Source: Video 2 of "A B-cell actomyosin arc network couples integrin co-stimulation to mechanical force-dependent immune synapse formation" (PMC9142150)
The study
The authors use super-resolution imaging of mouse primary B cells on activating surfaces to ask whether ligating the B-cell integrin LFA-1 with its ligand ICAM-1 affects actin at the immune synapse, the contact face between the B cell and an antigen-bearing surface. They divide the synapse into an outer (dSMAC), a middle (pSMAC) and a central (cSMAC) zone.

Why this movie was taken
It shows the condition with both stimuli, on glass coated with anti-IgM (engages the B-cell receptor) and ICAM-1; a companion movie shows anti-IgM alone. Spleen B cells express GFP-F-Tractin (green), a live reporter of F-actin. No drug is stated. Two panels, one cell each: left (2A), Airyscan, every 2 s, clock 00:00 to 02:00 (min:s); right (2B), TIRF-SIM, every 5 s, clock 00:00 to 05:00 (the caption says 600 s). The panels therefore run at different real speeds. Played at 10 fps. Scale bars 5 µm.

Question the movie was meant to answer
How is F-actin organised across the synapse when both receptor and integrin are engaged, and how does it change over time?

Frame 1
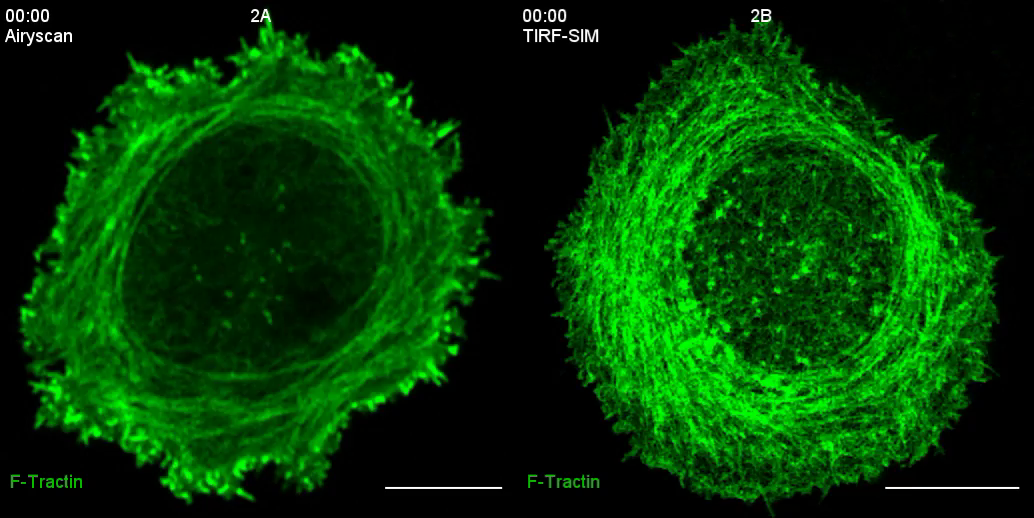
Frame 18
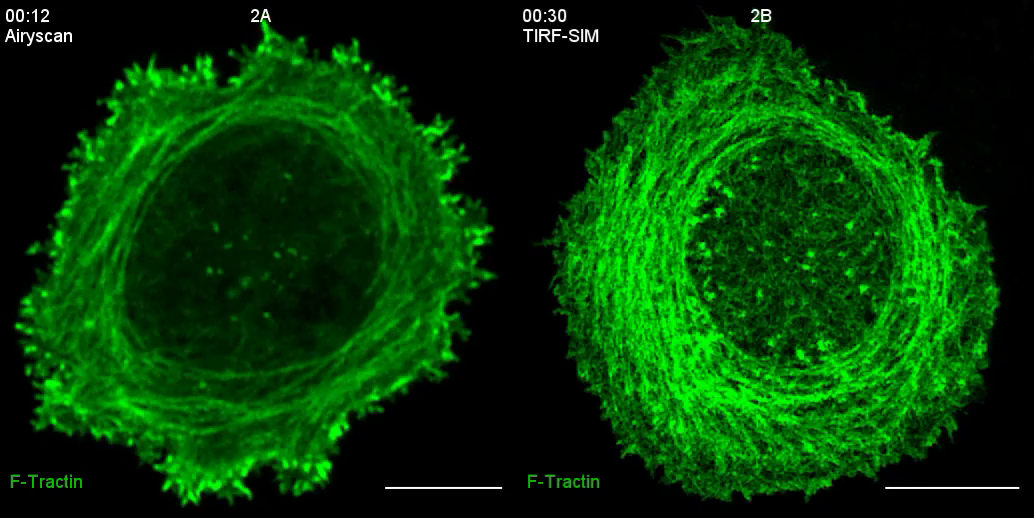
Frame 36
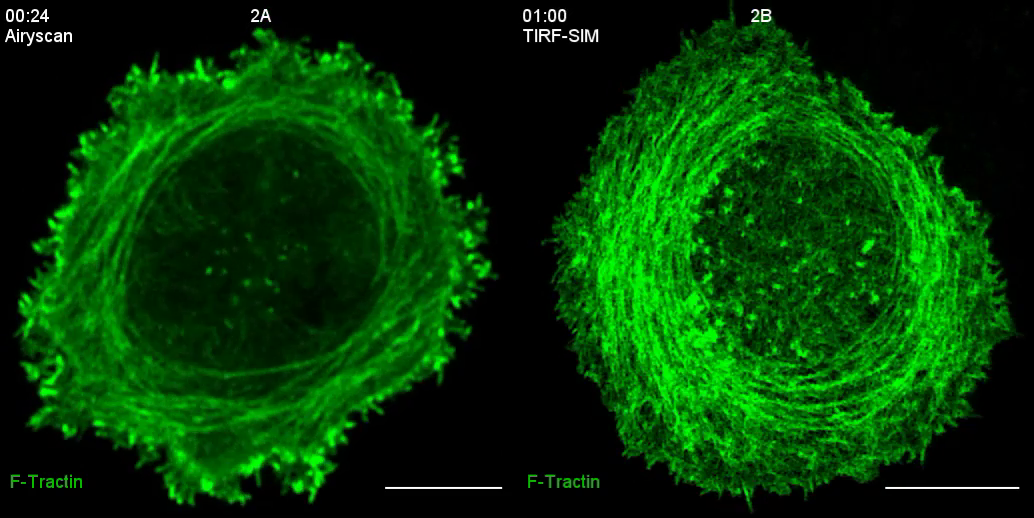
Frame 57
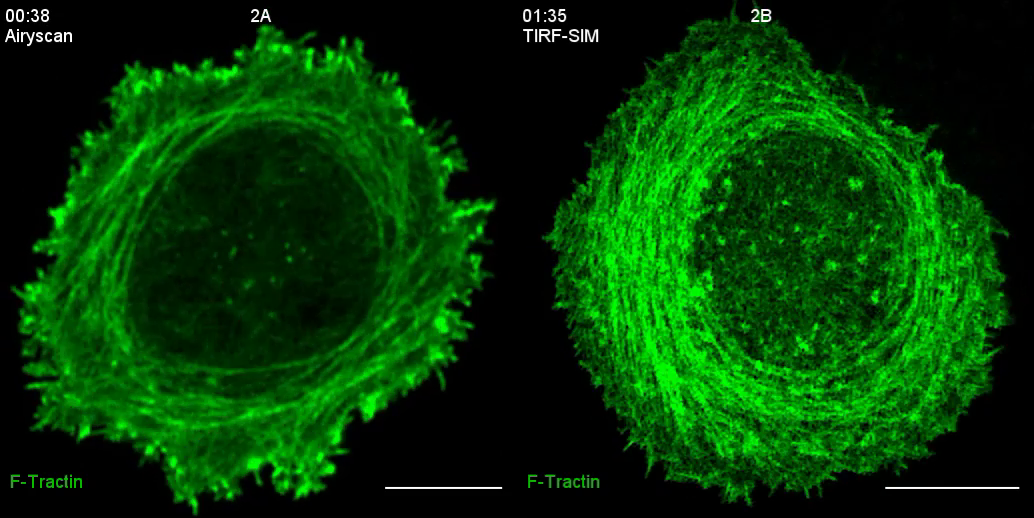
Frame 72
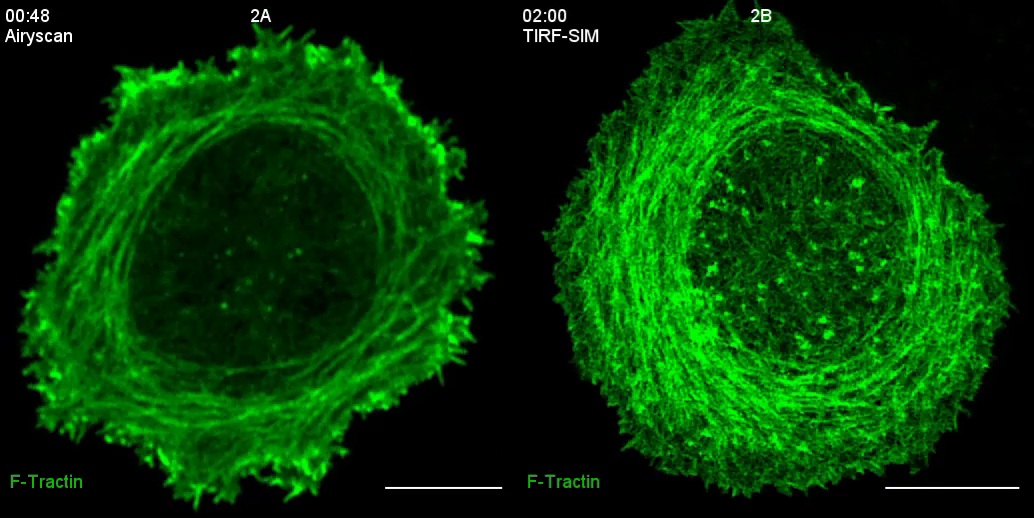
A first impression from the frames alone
One cSMAC actin focus dims and rebuilds at nearly the same site, and late in the movie an actin-poor halo borders it. Seen: while most foci change within 5–10 s, actin at this site brightens and fades repeatedly (nearly lost about 02:15–02:20, bright by 02:25, large at 03:20–03:35 and 04:25–04:30, faint about 04:40, rebuilt by 05:00). Late in the movie it has a dark zone beside it (04:30, 05:00), and a dark patch remains when it is faint (04:40). The notes cover the recurrence but not the halo. Inference: a lasting nucleator, such as a receptor cluster, an adhesion or an uptake site, could repeatedly trigger branched assembly. The halo suggests local depletion of mesh, membrane lifted or pulled inward, or steric exclusion of the arcs. A podosome-like unit with a core and a surrounding zone is another possibility.

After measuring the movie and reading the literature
One actin spot persists, flickering, in B-cell synapse
In one B cell, one actin spot at the edge of the centre of the contact face stays in place for all 61 images over five minutes while its brightness rises and falls, but the dark patch beside it is no darker than other gaps nearby.

Limits first: this is one site in one cell, without antigen, clathrin or Arp2/3 label and imaged every 5 s. Why the actin persists is untested, and repeated rebuilding cannot be separated from one long-lived fluctuating patch.

When B cells press on an activating surface, small actin spots flicker at the centre of the contact; published work on naive cells finds that most last under 5 s. The first reader chose a spot at the lower edge of the centre and claimed that it dims, rebuilds in place and gains a dark halo.

The place is real. A focus is present in 61 of 61 images, drifting inward at 0.22 µm/min, slower than the published arc speed of 1.07 µm/min. None of 672 control paths matches its mean or minimum contrast. Along the same margin, where arcs are equally near, only this site never weakens. Displacing the movie in 30-s blocks gives at most 85% occupancy; the site has 100%. It was chosen because it stood out, and weaker persistent places exist in the same cell.

"Nearly lost" overstates the dimming: brightness ranges 1.8-fold, lowest at 02:15, without a rhythm.

The halo fails. A dark crescent appears late, but dark strips lie under the focus in the first 40 s too. Across five time blocks the site's darkness sits between the 21st and 79th percentile of the margin, and five patches elsewhere are as dark late on. It is probably a gap inside the innermost arc and does not argue for depletion, a podosome or lifted membrane.

Three of four other movies tested hold places above the block null, including the cell without ICAM-1; the fourth was uninformative. In Video 3 one actin ring stays fixed for five minutes, rim above centre in 100 of 102 images while its brightness doubles and halves. Yet its centre is darker than background in only 32% of images, and a few control positions score as well, so I withdraw "lasting hole".

The best explanation is a long-lived place of actin assembly carried inward with the margin. Arp2/3 inhibition lowers central actin in A20 cells, which fits, but no single focus was tested. Arcs piling actin onto one point remain a rival.

The source paper passages and the figures opened do not report it. Stable central foci lasting up to 20 min are known in germinal-centre B cells, and antigen-stabilised actin patches at B-cell synapses. What is left is one long-lived site in a naive cell on anti-IgM/ICAM-1 glass: a new case of a known kind.

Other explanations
1. One long-lived focus that fluctuates, with no repeated nucleation: not excluded; indistinguishable at 5 s per image. 2. Chance hits in a crowded field: about 5%; 0 of 672 paths match, null maximum 0.85 against 1.0. 3. Passive collection by inward arcs at one margin point: about 20%. For: kymograph shows arcs converging there, and the site moves with the margin. Against: no other margin position meeting arcs keeps contrast of 80 or more. 4. Podosome/invadosome-like unit with core and clear ring: about 15%. For: long life. Against: crescent is one-sided and ordinary; the Video 3 ring has the opposite geometry. 5. SIM ringing for the halo: about 10%; one-sided, far from the core, and not darker when the core is brighter (r = +0.68, 13 images; overall r = 0.05; the measured minimum jumps between places, so weak). The same sign weakly opposes depletion by the core. 6. Membrane lifted out of TIRF: untestable without a membrane dye.

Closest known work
Nearest: PMC8236648 (opened, passages): germinal-centre B cells form WASp-dependent stable central actin foci, detected up to 20 min. Same: long-lived central actin. Differs: germinal-centre cells on lipid bilayer. PMC6917489 (opened, passages): Arp2/3-made foci in naive B-cell synapses, most under 5 s, meeting antigen clusters stochastically; differs in lifetime, substrate and absence of ICAM-1. PMC6599028 (opened, passages): invadosome-like central actin patches, longer-lived with antigen, partly with clathrin, on gel. PMC10715734 (opened, passages): N-WASP/Arp2/3 inner foci moving centripetally from lamellipodia. PMC10202956 (abstract only): podosome oscillations, a lead only. Left as new: one followed site in a naive B cell on anti-IgM/ICAM-1 glass that stays occupied for 5 min among short-lived foci.

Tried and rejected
Halo as distinctive: rejected. Periodic flicker: no positive later peak at the site; none of note in the ring, where the autocorrelation only decays and turns negative. A lasting actin-free hole in the Video 3 ring: not supported, centre darker than background in 32% of images. Foci preferring hole rims across movies: 0.049/0.034 (Video 3), 0.025/0.033 (5A), 0.040/0.032 (1B), inconsistent, not claimed. Video 5A persistence: no clusters above a saturated null. Chance recurrence, duplicated frames, brightness drift: rejected (cSMAC median 65-74). First cSMAC segmentation failed in some images and was not used; a check's mask excludes the site itself, so its controls are more central, which is why the margin scan was added. A first attempt at that scan crashed. A Video 3 crop missed the ring.

